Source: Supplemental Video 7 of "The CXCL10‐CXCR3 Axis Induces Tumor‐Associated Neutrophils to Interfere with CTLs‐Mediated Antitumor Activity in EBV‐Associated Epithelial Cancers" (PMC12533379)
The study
The authors culture neutrophils from healthy human donors in medium conditioned by EBV-negative or EBV-positive epithelial cancer cells (nasopharyngeal: HK1, HK1-EBV; gastric: AGS, AGS-EBV), and study neutrophil extracellular traps (NETs: DNA fibres with granule proteins) and their relation to T-cell killing of tumour cells.

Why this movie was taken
It is one of eight time-lapse movies of neutrophils in these supernatants, some with DNase I, an enzyme that digests DNA. Which supernatant this movie shows, and whether DNase I was present, is not stated in the caption or in the frames. Freshly isolated neutrophils sit in a 10% Matrigel, 10% PureCol and 80% supernatant gel. Green is SYTOX Green (5 nM), a DNA dye that does not enter cells with intact membranes; grey appears to be transmitted light. Single panel; Z-stacks every 10 min for 4 h, matching the 25 frames. No clock or scale bar is visible in the frames shown.

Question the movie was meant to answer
Does the SYTOX Green signal of neutrophils change over 4 h in this condition, and in what form does it appear?

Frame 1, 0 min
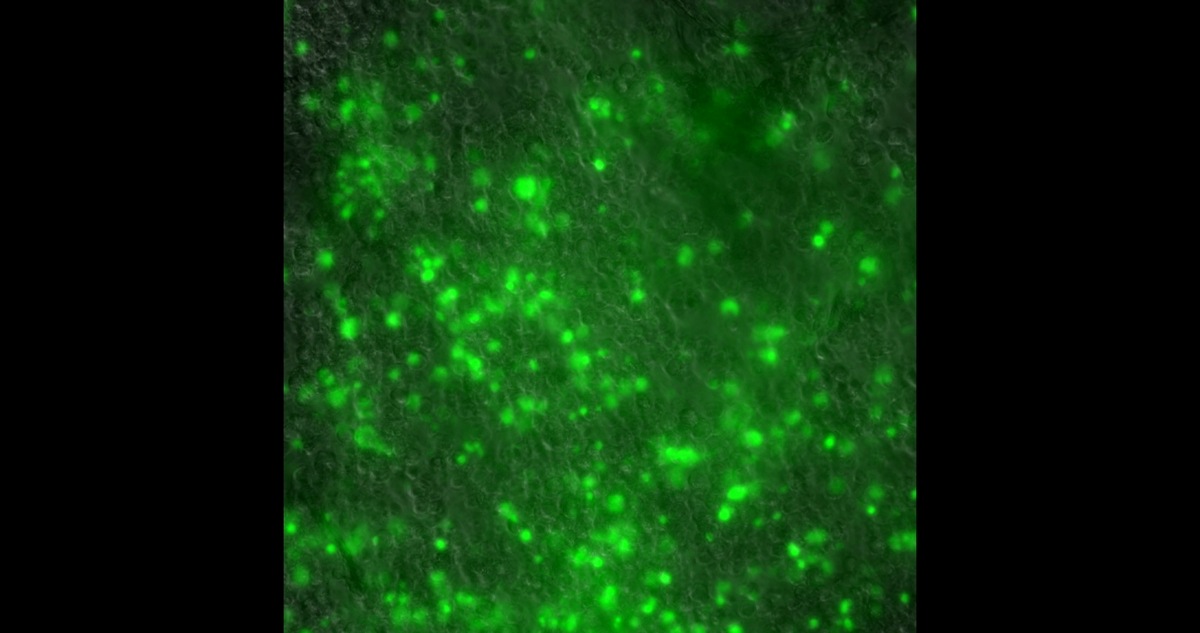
Human neutrophils are short-lived blood cells packed with antimicrobial granules and carrying a lobed, condensed nucleus. Here they sit in a soft Matrigel-collagen gel, bathed in factors released by cancer cells. From other work, a strongly stimulated neutrophil can make a NET: oxidants, granule proteases and, in some pathways, histone citrullination by PAD4 loosen the chromatin, the nuclear envelope and plasma membrane give way, and DNA spills out carrying elastase and myeloperoxidase. SYTOX Green reports DNA that has become accessible, so it marks NETs but also any dead cell with a leaky membrane; shape and timing must help separate them. The movie tests whether more DNA becomes exposed over 4 h, and whether it stays compact or spreads.

The population is already mixed. Transmitted light shows closely packed, rounded cells, most without obvious SYTOX signal and so probably intact, while many scattered or clustered cells expose DNA. Most of that signal is compact and roughly nucleus-sized, as expected of permeabilised cells whose chromatin has not dispersed. These cells may have died during isolation and embedding, or responded before imaging began. Larger hazy patches could be loosened chromatin or out-of-focus cells; I see no clear extracellular DNA fibres yet.

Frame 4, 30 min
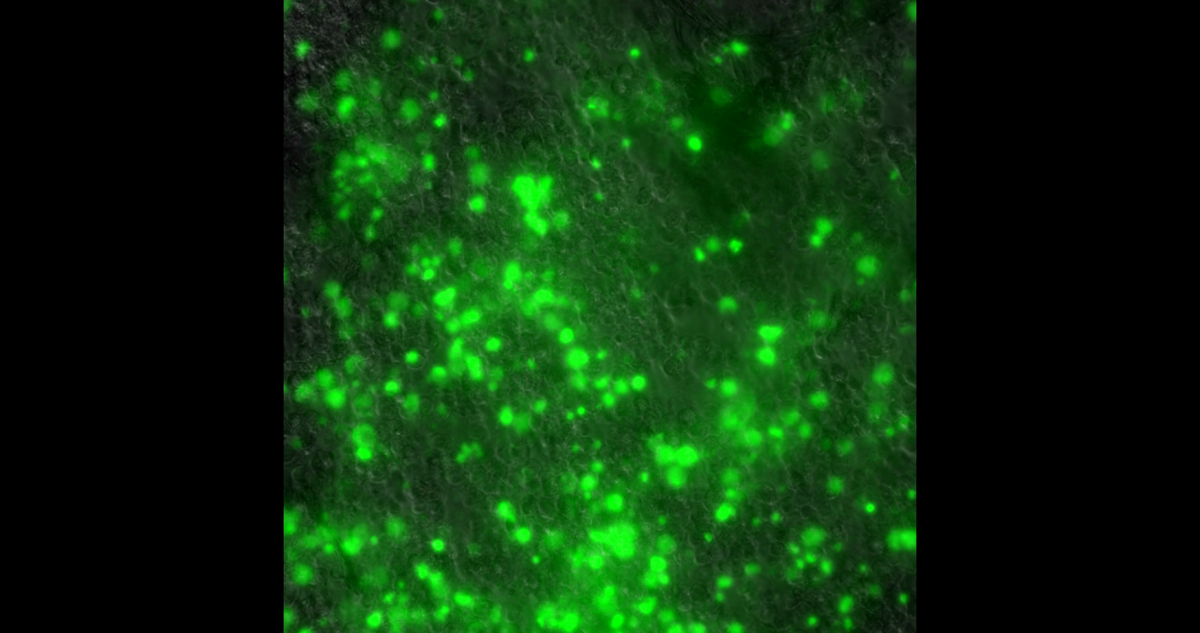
More neutrophils are losing their membrane barrier, and those already permeable are binding more SYTOX. Isolated cells light up within a single 10-minute step, including one beside the dim, cell-poor patch by 20 min, which fits abrupt membrane failure. Many cells that were positive at the start instead brighten gradually in place, and most widen little: along a chain in the central region the signal rises while most bodies keep or even lose width. That favours gradual permeabilisation and dye loading, slow at 5 nM, over chromatin swelling so far, though a minority of bodies do broaden. The surrounding haze fades meanwhile. Unbound SYTOX is nearly dark, brightening more than 500-fold on nucleic acid (PMC5574961), so the haze is more likely dissolved DNA or cells out of focus, and its loss probably reflects dilution, bleaching or digestion.

The strongest gain is in clusters: in two of them, separate spots merge into broad, confluent patches. This could be decondensed DNA spreading between neighbours, or several adjacent cells rupturing and blurring together. No fibres are evident, so the patches are not proof of NETs. A few spots dim or disappear, perhaps through movement out of focus or DNA loss, which alone does not reveal DNase.

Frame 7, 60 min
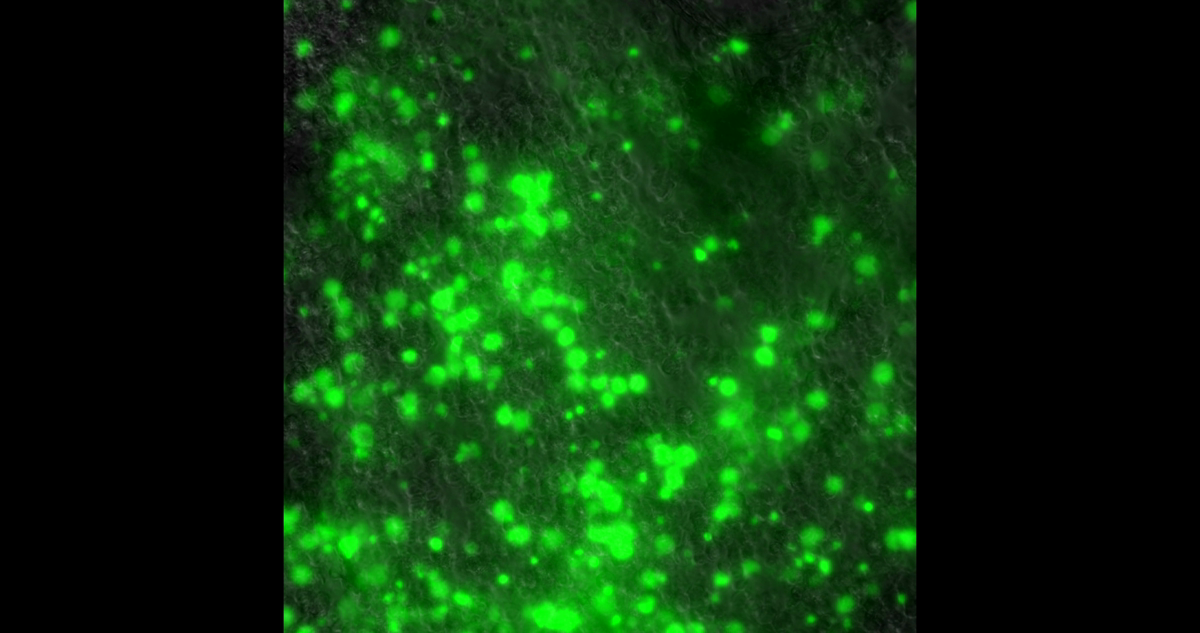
Exposed chromatin is now swelling in some neutrophils and vanishing from others. Along the chain in the central region, dim, irregular spots become bright, round and clearly broader; the body at the free end of the chain's row grows about 1.5-fold in width since 30 min, until it is about as wide as an intact neighbouring cell. Its edge stays sharp, and a pair of small bodies just below the chain also becomes brighter without widening, so dye loading or blur alone does not explain the growth. Nuclear decondensation is the likely cause. In PMA-driven NETosis, chromatin likewise expands until it fills the cell (PMC6138659), but there the swelling comes before membrane rupture; here the cells already admit dye, so swelling of a dead, leaky cell's nucleus is as good an explanation.

Other neutrophils become SYTOX-positive abruptly and then lose the signal: the cell beside the dim, cell-poor patch has almost vanished, and two others that appear at cluster edges by 40 min have largely faded by 60 min. Neighbours hold or gain signal, so bleaching or a field-wide focus shift is unlikely. DNA may disperse below detection or be cut by nucleases, though a cell leaving the focal plane could also fade. Fading fits DNase I, but cells can supply nucleases and it does not show that enzyme was added. Lower clusters become more confluent as adjacent cells turn positive, and still no fibres are visible.

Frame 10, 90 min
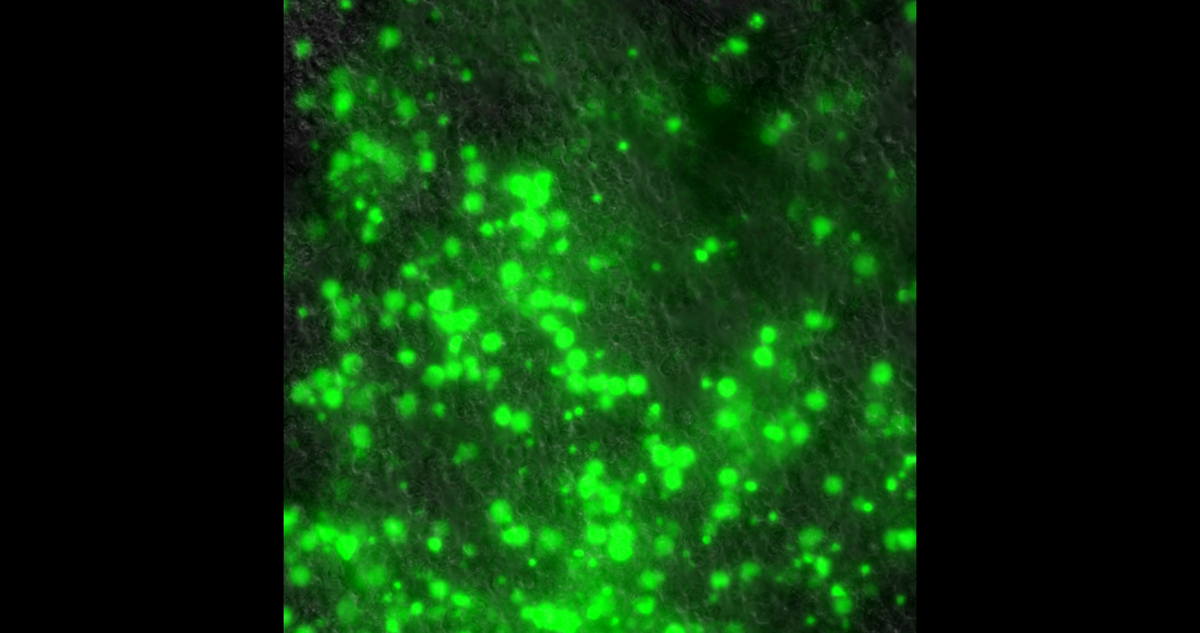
Retained chromatin is still swelling while neutrophils keep losing their membrane barrier one at a time. In the central chain, the bodies of the row broaden by roughly 10–20% and close the gaps between them, reaching or slightly exceeding the width of an intact cell. The growth is slowing, so their decondensation is probably nearing its limit. The small pair below keeps its width, so swelling is a choice of individual cells, not a change in the whole field. New SYTOX-positive cells appear within single 10-minute steps, including one above the lower three-lobed cluster and one near the upper edge by 90 min.

Transient exposure recurs: a cell in the right half, away from the clusters, is bright at 80 min and only a broad, dim disc at 90 min. A small cell beside the isolated pair fades over 20–30 min into faint specks. Rapid decondensation followed by dilution or nuclease cutting would explain both, though the first could also have left focus.

A confluent patch in the lower centre now resolves into separate rounded bodies as signal between them fades. That weakens the case for stable DNA spreading between neighbours and favours overlapping dead cells, with some short-lived DNA perhaps lost. No fibres are visible.

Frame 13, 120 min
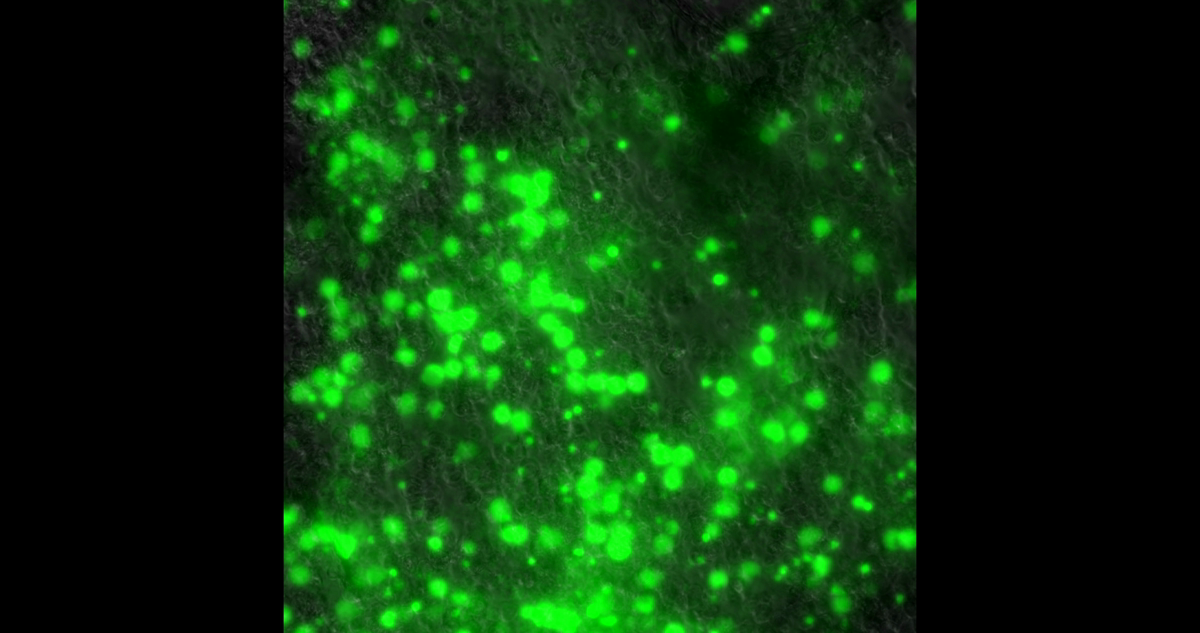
Exposed DNA is turning over: neutrophils continue to rupture singly while others lose their signal. The bright share of the field stays near 23% from 90 to 120 min despite the new arrivals, so total SYTOX signal understates how many cells have died. New compact spots appear within one step below the isolated pair and at the head of the central chain by 110 min, then near the upper cluster by 120 min. The chain-head patch enlarges abruptly and then holds, which fits a neighbour rupturing better than DNA slowly spreading.

The cell above the lower three-lobed cluster, newly positive at 90 min, is only a faint trace by 120 min. Another in the right half flares at 100 min and is faint 20 min later, while the lower cell of the isolated pair dims beside a steady neighbour. This repeated local loss makes focus drift a weaker general explanation and supports dispersal or nuclease cutting, though not necessarily added DNase I.

The chain shows both fates side by side. Its swollen bodies have stopped growing and stay bright, but a smaller body just beneath the row, which never swelled as far, begins to fade. Swelling therefore does not by itself doom the DNA to loss. Still no fibres are visible.

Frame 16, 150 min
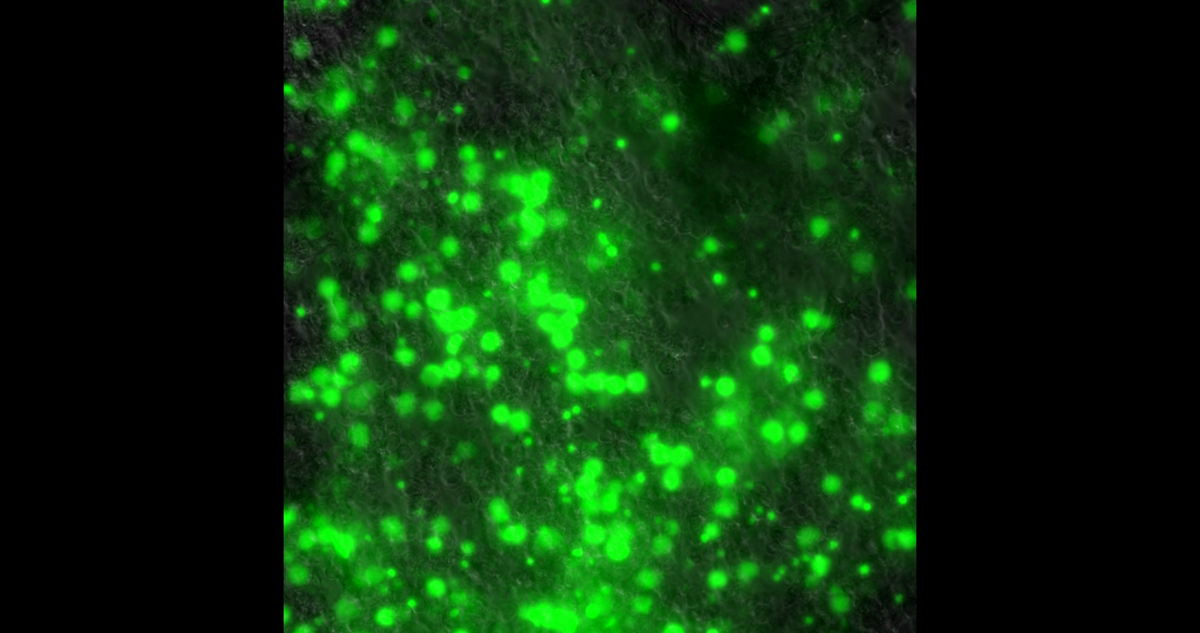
Exposed DNA is lost at very different speeds from one neutrophil to the next. Neutrophils still become permeable singly. One lights up in the right half below the upright pair there by 130 min, and one beside the upper part of the central chain by 140 min; both remain bright and compact at 150 min, so their chromatin is retained, at least for now. The chain's new lobe appears in one step and leaves its neighbours unchanged, again favouring a local rupture over spreading DNA.

Other cells expose DNA only briefly. One near the left edge and one between the left-hand cluster and the chain are bright at 130 min, much dimmer at 140 min and essentially gone at 150 min; another above the left-hand cluster flares at 140 min and is nearly lost one frame later. Such rapid loss probably reflects chromatin dispersing or being cut almost as it is released, although brief passage through focus remains possible. Between these extremes, the spot that lit up near the upper cluster at 120 min fades steadily over 30 min, so the cells form a range and not two clean classes. The rate of loss may depend on how accessible the chromatin is to nucleases.

A newly positive body in the upper left is smaller than most established ones, perhaps a condensed nucleus. No fibres are visible.

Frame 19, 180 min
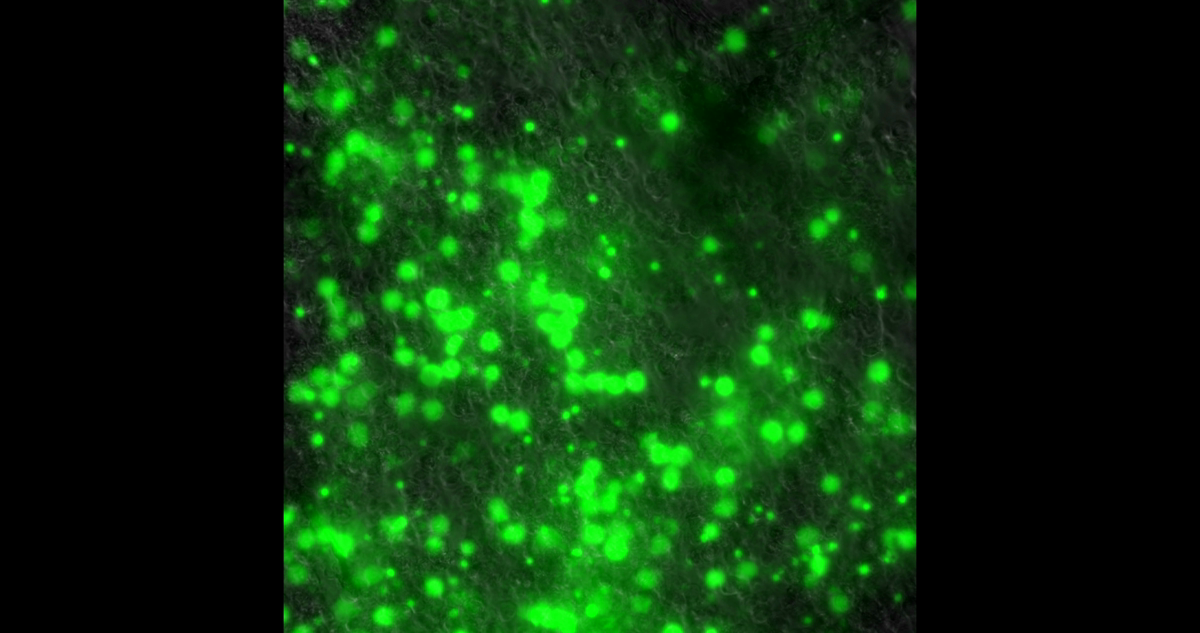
Neutrophils are still becoming permeable one by one, but most newly exposed nuclei are small and compact. Several appear by 170 min, including single bodies right of the upper cluster and near the left edge, and remain at 180 min. They are about half as wide as an intact cell, like the small pair below the chain that has kept this size since the start. Their chromatin may be condensed, as in late apoptotic cells that have lost membrane integrity, or may not yet have swollen. Along the right side, one cell beside an established positive neighbour first shows a broad, dim disc, then becomes brighter and more compact over 20 min. Dye loading or movement into focus would explain that better than DNA spreading.

Loss also runs at two speeds. An irregular, hazy flare beyond the dim, cell-poor patch lasts only one frame, at 160 min, the best candidate here for rapid DNA release and dispersal. Another cell in the right half fades over 30 min to faint specks, consistent with gradual DNA cutting or fragmentation. Most of the chain holds, but one side lobe of the upper cluster fades into a dim haze beside lobes that stay bright. Loss now outweighs gain: the bright share of the field slips from 22% to 21% even though new cells keep appearing. No fibres are visible.

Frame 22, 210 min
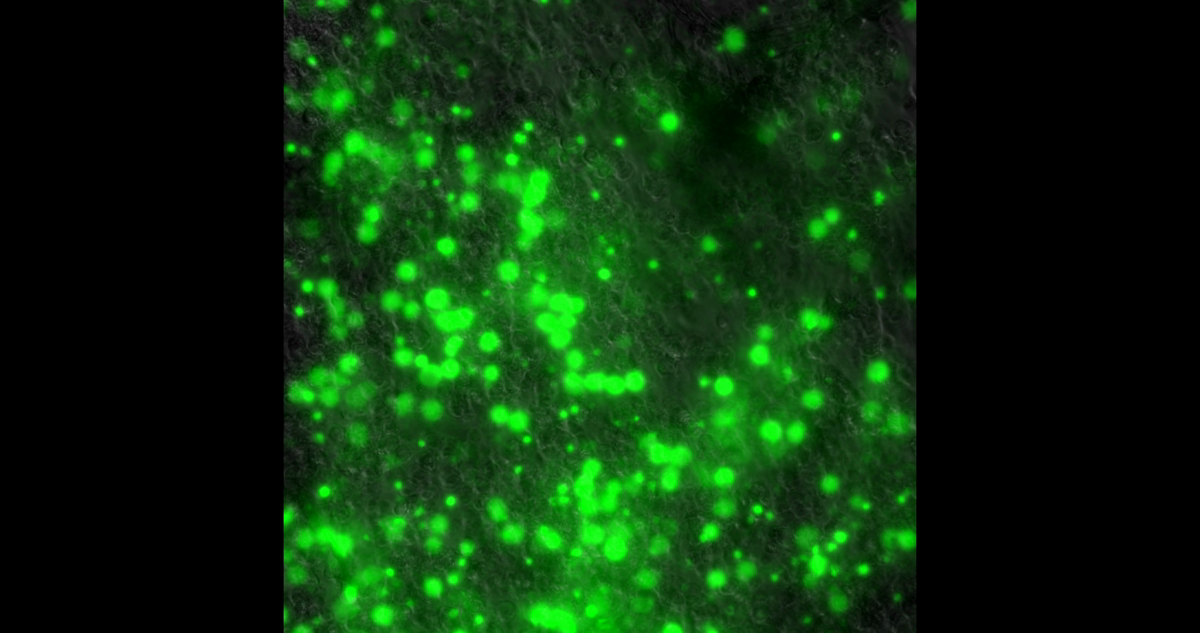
Neutrophils keep losing membrane integrity one by one, and most newly exposed nuclei keep their DNA condensed. Above the upper cluster, a small, sharp body appears at 190 min and another at 200 min, forming a short line with one already positive; others light up near the left edge and beside a left-hand cluster. All remain compact at 210 min. This suggests late apoptotic or otherwise condensed nuclei more than NET release. The closely timed neighbours could reflect shared local stress or simply dense packing. In the lower centre a dim, hazy body becomes a bright, smooth oval at 200 min, most simply a second cell rupturing over an older one.

Elsewhere, a dim disc left of the central chain brightens and sharpens at 190 min, then holds, probably through fuller dye access or movement into focus. Loss continues too: a body near the right edge, bright at 190 min, becomes faint and irregular by 210 min, and the one below it fades by 200 min.

The upper end of the central chain, which lit up at 110 min, also dims gradually, so long-retained DNA is not permanently held. Neighbours stay bright, favouring local DNA loss, though a focus change remains possible. No fibres are visible.

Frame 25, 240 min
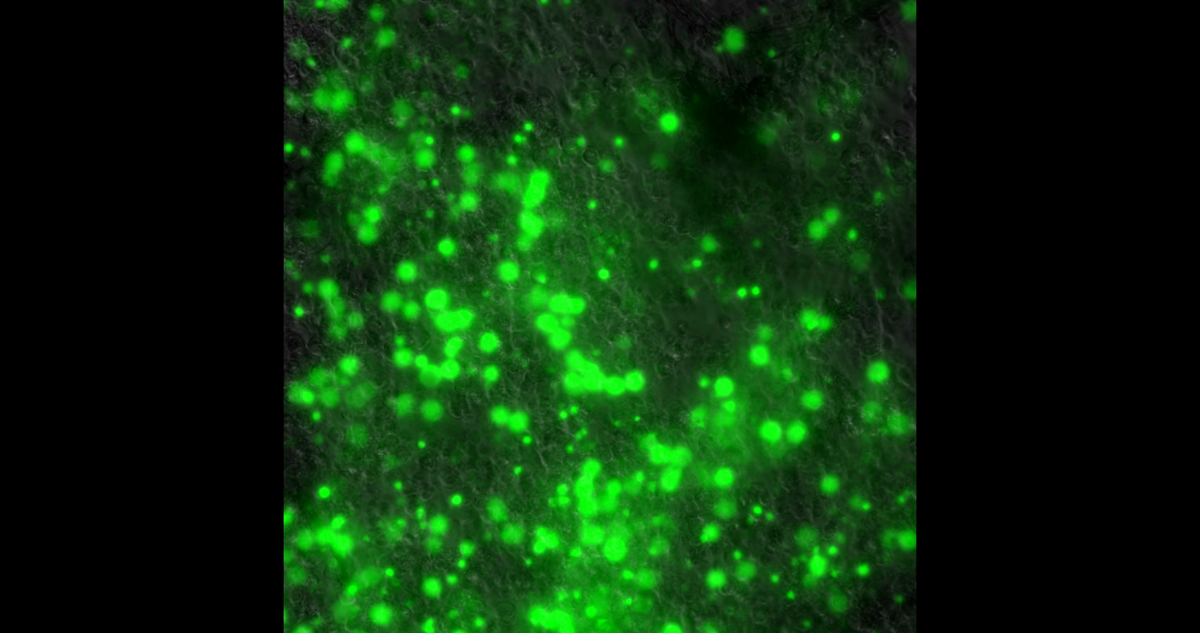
Neutrophils are still losing membrane integrity, and the last half hour repeats both fates of their DNA. In the central chain, a body appears in one step at 220 min, filling the gap between the row and the cell above it, then holds. Another neutrophil's rupture explains this better than DNA spreading between cells. Small, compact bodies also appear, including one beside an already positive body at 230 min, which fits condensed nuclei.

By contrast, two cells between the upper cluster and the cell-poor patch flare together at 230 min and are faint, broad discs by 240 min. Rapid dispersal or nuclease cutting could explain this, but simultaneous movement through focus could too. One cell inside the central chain, positive since 140 min, dims more slowly beside steady neighbours. In the lower centre, the smooth oval body becomes lobed at 230 min, most simply because another nucleus is newly exposed at its side.

Over 4 h, SYTOX-accessible DNA first accumulates and then slowly declines: bright signal covers 14% of the field at 0 min, about 23% at 90–140 min and 20% now. Single-step ruptures continue at about eight per 10 min in this field, so the decline means that loss of exposed DNA has overtaken a steady supply. What persists is mainly swollen, cell-wide bodies and small, compact ones. No fibres are visible, so NET release remains unproven, and the turnover cannot establish whether DNase I was present.

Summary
Neutrophils keep DNA behind nuclear and plasma membranes; SYTOX Green reports it once those barriers fail. At 0 min the population is already mixed: many cells look intact, while scattered and clustered cells expose DNA in compact or hazy patches. Over the first half hour, already positive cells mostly brighten without widening, as expected of gradual permeabilisation and dye loading. From about 30 to 90 min many then swell: in the central chain, bodies in the row broaden about 1.5-fold or more, with sharp edges, to at least the width of an intact cell. That fits chromatin decondensation. A small pair just below the chain brightens but never swells. Swelling stops by about 120 min, and many swollen bodies persist to 240 min.

Neutrophils also rupture singly and abruptly, at a steady rate of about eight per 10 min in this field. These new bodies are mostly small, and their DNA lasts for very different times: roughly a quarter lose more than half of their new signal within 20 min and nearly 60% within an hour, beside steady neighbours. Dispersal or nuclease cutting could remove it, though movement out of focus could explain individual losses. Exposed DNA therefore reflects a balance of rupture, swelling, retention and loss.

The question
Yes, SYTOX signal changes, and not in one direction. Bright signal covers 14% of the field at 0 min, 21% at 60 min and about 23% at 90–140 min, then slips to 20% at 240 min, although ruptures continue. It appears as swollen, cell-wide bodies, confluent clusters and small, compact bodies; compare 0, 30, 90, 120 and 240 min. I see no extracellular fibres. In Supplemental Video 3 of the same paper a clump grows into a large confluent cloud; nothing comparable forms here, though its display scaling may differ.

The movie answers the question partly. It shows timing and form well, but the brightest bodies saturate, early brightening includes dye loading, and blur could hide thin fibres. NET release remains unproven, and the movie identifies neither the supernatant nor DNase treatment.

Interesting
1. Two kinds of body coexist. Many cells positive at the start brighten gradually and swell to cell width; most cells that light up abruptly are about half a cell wide, and those that last an hour barely swell. New bodies become only slightly smaller after about 100 min, so large early and small late bodies differ mainly in swelling after exposure. Decondensing and condensed, apoptotic nuclei would fit. Confidence is high for the swelling, low for its cause: in PMA-driven NETosis chromatin fills the cell before the membrane ruptures (PMC6138659), but a leaky dead nucleus might swell too. A cell-permeable DNA dye, citrullinated histone and caspase-3/7 labelling, with caspase or PAD4 inhibitors, could test this.

2. Some exposed DNA vanishes within 10–20 min, some fades over an hour, and some lasts for hours. Chromatin compaction or bound proteins may protect some cells from nucleases. Confidence is high for selective loss, low for mechanism. Full Z-stacks with a second DNA label and faster imaging would exclude focus changes; a nuclease inhibitor or added DNase I would test digestion.

3. Positive cells form chains and clusters, and gaps fill by single-cell rupture, as in the chain at 220 min, or by swelling of neighbours, as in its row by 90 min. Dying neighbours may release damaging signals, or cells may simply be packed along the matrix. Confidence in local spread is low. Comparing rupture times with randomised positions, at lower cell density and with matrix imaging, would test it.

